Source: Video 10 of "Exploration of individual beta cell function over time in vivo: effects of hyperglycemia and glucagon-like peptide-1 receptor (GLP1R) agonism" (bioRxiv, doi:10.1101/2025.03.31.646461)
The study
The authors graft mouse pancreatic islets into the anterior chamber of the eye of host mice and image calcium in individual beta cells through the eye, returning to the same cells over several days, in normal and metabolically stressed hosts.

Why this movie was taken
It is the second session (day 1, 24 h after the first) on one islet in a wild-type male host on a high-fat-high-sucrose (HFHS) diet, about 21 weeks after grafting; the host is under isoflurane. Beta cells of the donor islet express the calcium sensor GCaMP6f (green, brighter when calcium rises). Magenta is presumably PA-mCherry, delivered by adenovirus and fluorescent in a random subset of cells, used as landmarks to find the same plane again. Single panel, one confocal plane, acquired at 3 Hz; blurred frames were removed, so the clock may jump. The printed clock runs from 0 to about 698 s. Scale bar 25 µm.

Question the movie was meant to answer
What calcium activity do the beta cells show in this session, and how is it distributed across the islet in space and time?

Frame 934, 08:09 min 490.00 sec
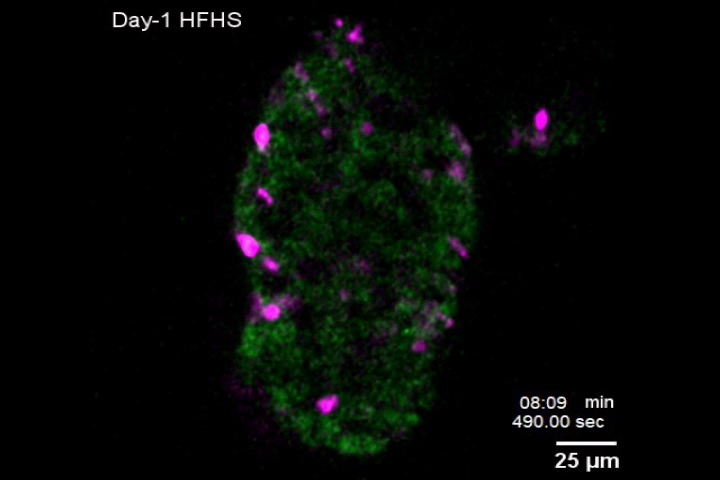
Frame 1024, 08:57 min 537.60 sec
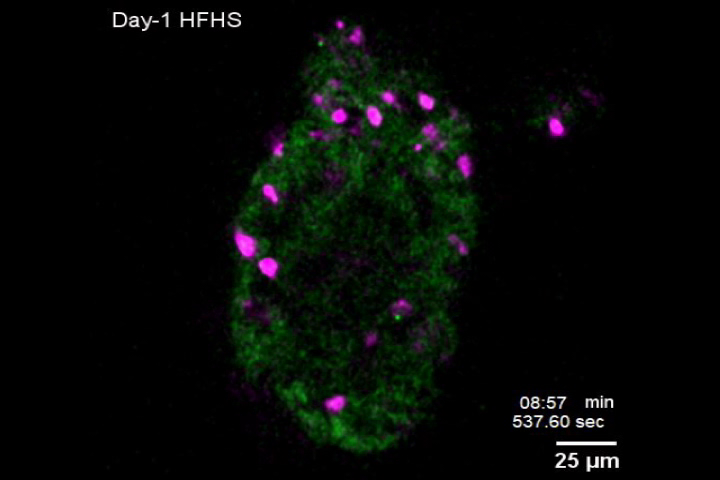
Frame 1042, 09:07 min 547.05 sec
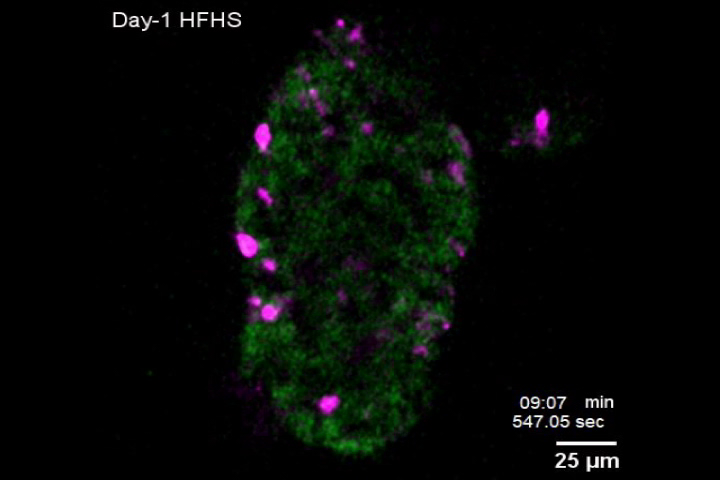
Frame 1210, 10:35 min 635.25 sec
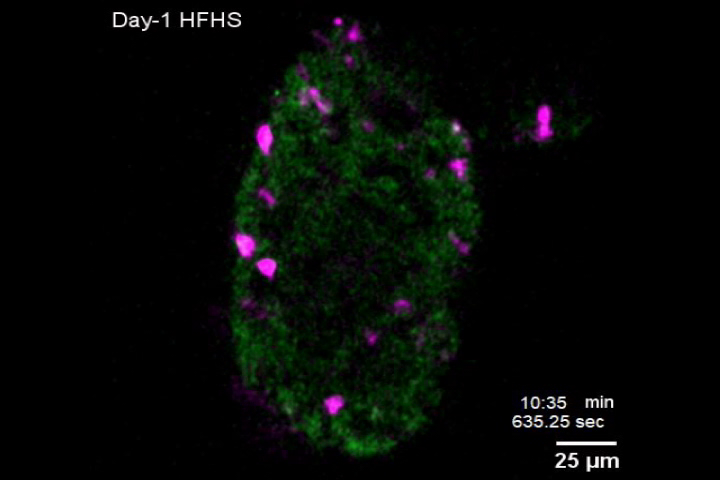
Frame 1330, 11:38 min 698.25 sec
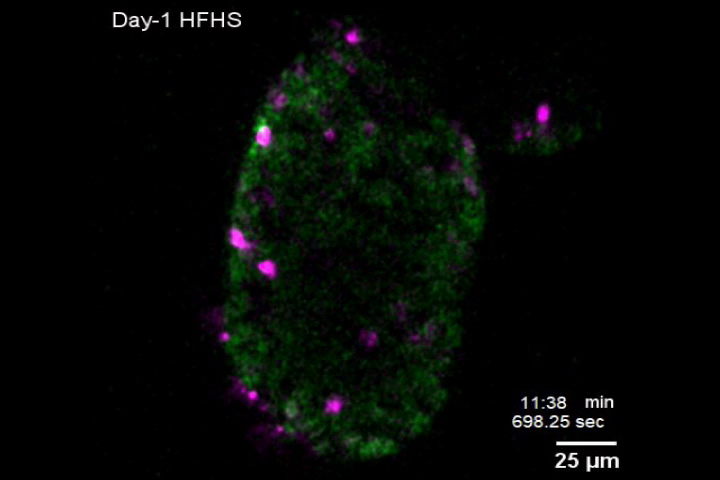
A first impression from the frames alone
One rim cell or small group flashes twice, about 34 s apart, in an otherwise silent islet. Seen: GCaMP6f rises to about 2.5 times its usual local level at 664 s and is back to baseline within about 3 s. It rises again at 698 s. In the last close-up the PA-mCherry cell looks whitish where GCaMP6f overlaps or adjoins it, so the labelled cell itself may be firing. Many earlier views with the same landmarks lack this brightness. Established: gap junctions normally pull a beta cell toward its neighbours' potential, so isolated firing beside silent cells is notable. Inference: this could be a more excitable or weakly coupled beta cell, or one with a local nerve or vascular input. It could also be an early responder as the islet leaves quiescence.

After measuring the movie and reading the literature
One islet-edge spot flashes twice while neighbours stay quiet
In a mouse islet that shows almost no calcium waves in this session, one to about three insulin cells at its upper left edge brightened briefly twice, about 35 s apart, in a way no visible change of focus explains, and the light did not spread beyond about 15-20 micrometres.

Tests that cannot be run come first: the full 3 Hz frames, discarded frames, a z-stack and time after 700 s are not available. Same-cell identity, duration of the second flash, and cause are therefore untested.

The question is whether one place on the rim of a quiet islet really flashes, or whether breathing merely moved it through focus. Depth changes constantly here, and a loose search gives 161 candidates, many of them plane shifts. The magenta landmarks serve as a depth ruler. At frames 1264 and 1330 green beside the upper-left labelled cell reaches 154 and 183, against 62-83 in the frames whose landmarks match best. Matching instead on surroundings only, red or green, still gives at most 91. Of 220 well-matched frames over the whole islet, these two events rank first and second. Magenta does not rise. The excess fades within about 16 um, and distant rim bands do not change. The observation is confirmed for 2 events at 1 site in 1 islet. Two corrections: baseline return is bounded at about 4.5 s, not 3 s, and 'otherwise silent' holds only for depths that recur, since a bright cell at frame 1075 cannot be matched.

Which cell fires is unclear. Light sits at both ends of the labelled profile in the first event, and on its top and outer edge in the second. Green within the profile doubles, though blur from neighbours may contribute.

The same islet on other days gives mixed evidence. No isolated flash was found here in 0 of 2 movies. The place does glow strongly in partial left-flank waves after quiet on day 0 and day 7, with neighbours. It does not lead them. So it is responsive beta-cell tissue, not a leader. Event 2 could be the start of such a flank wave, cut off by the end of the movie; event 1 was not. Weak recruitment is the best reading (inference); coupling, nerves, vessels and diet effects are untested.

The paper reports abortive HFHS waves and marks its day-1 leader elsewhere. Its day-1 raster has a few single-cell rows that brighten near the end, possibly these cells, unlocated and undiscussed. Supplementary Fig. 2 gives islet averages only. Hence 'partly'.

The nearest study found no convincing localised subcritical beta-cell events in slices and suggested they might exist in vivo. What is left as new is a single small example.

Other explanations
1. Focus or tilt bringing a constantly bright object into view: about 0.1. For: depth changes do make false flashes elsewhere in this movie (upper-right white spot; frame 1075 in a unique plane); the green-texture match is weak (r about 0.5), so a small tilt is not fully excluded. Against: no matched frame shows it.
2. Autofluorescent or passing object, frame noise or compression: about 0.07. For: pole-like spots at 1264 and outer-edge beads at 1330 are not a plain whole-cell shape. Against: same site twice, two decoded frames in event 1, cell-sized, no magenta rise.
3. Start of a left-flank wave cut off by the end of the movie: about 0.3 for event 2 only (overlaps the main reading). For: on days 0 and 7 this site is bright in the first weak flank waves. Against: no flank rise at 1330; event 1 was followed by quiet.
4. Leader of the flank: not supported. On day 7 it is synchronous or slightly late (median onset +0.3 s; correlation peak at 0 to +1 sample); on day 0 no consistent lead, and at frame 550 the light starts nearer the top. Sampling of 1 to 1.6 s limits this.

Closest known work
PMC5743929 (opened, passages) is the nearest: beta-cell waves in slices and a model span many sizes; no convincing subcritical, localised events in slices, but said to be possible in vivo. Same: the concept. Left as new: two local events at one site in one islet in vivo.
PMC11996457 (the source; opened by DOI): same islet; abortive HFHS waves, persistent leaders; no lone repeated flash described.
PMC11343800 (opened, passages): eye-chamber islets on Western diet; per-cell spiking and coordination; coordination rose there, unlike here; no single site followed.
PMC11177084 (opened, passages): in vivo 3 Hz imaging, connectivity with glucagon-receptor loss.
PMC9007585 (opened, passages): zebrafish, nerves alter beta-cell coupling; bears only on the untested nerve idea.
PMC13124488 (opened, passages): protocol; warns of heartbeat and breathing plane shifts.
PMC5040430 (abstract only): inexcitable cells suppress an islet through gap junctions.

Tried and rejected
Unmatched or loosely matched brightness search: 161 candidates, many of them plane changes. Rim kymograph of this movie: dominated by plane changes at about frames 304, 640, 838 and 1300. Frame 1075 bright cell as another lone flash: undecidable, unique plane; so 'otherwise silent islet' is not proven for all depths. Flank wave at 1330: none found. Leader test: no lead on day 0 or day 7. Lone flash search on day 0 and day 7: 6 and 1 candidate frames where the site exceeded twice its quiet median with the lower flank quiet; on viewing, each belongs to a wider upper-left or partial wave. Six literature searches: no report of this specific event.

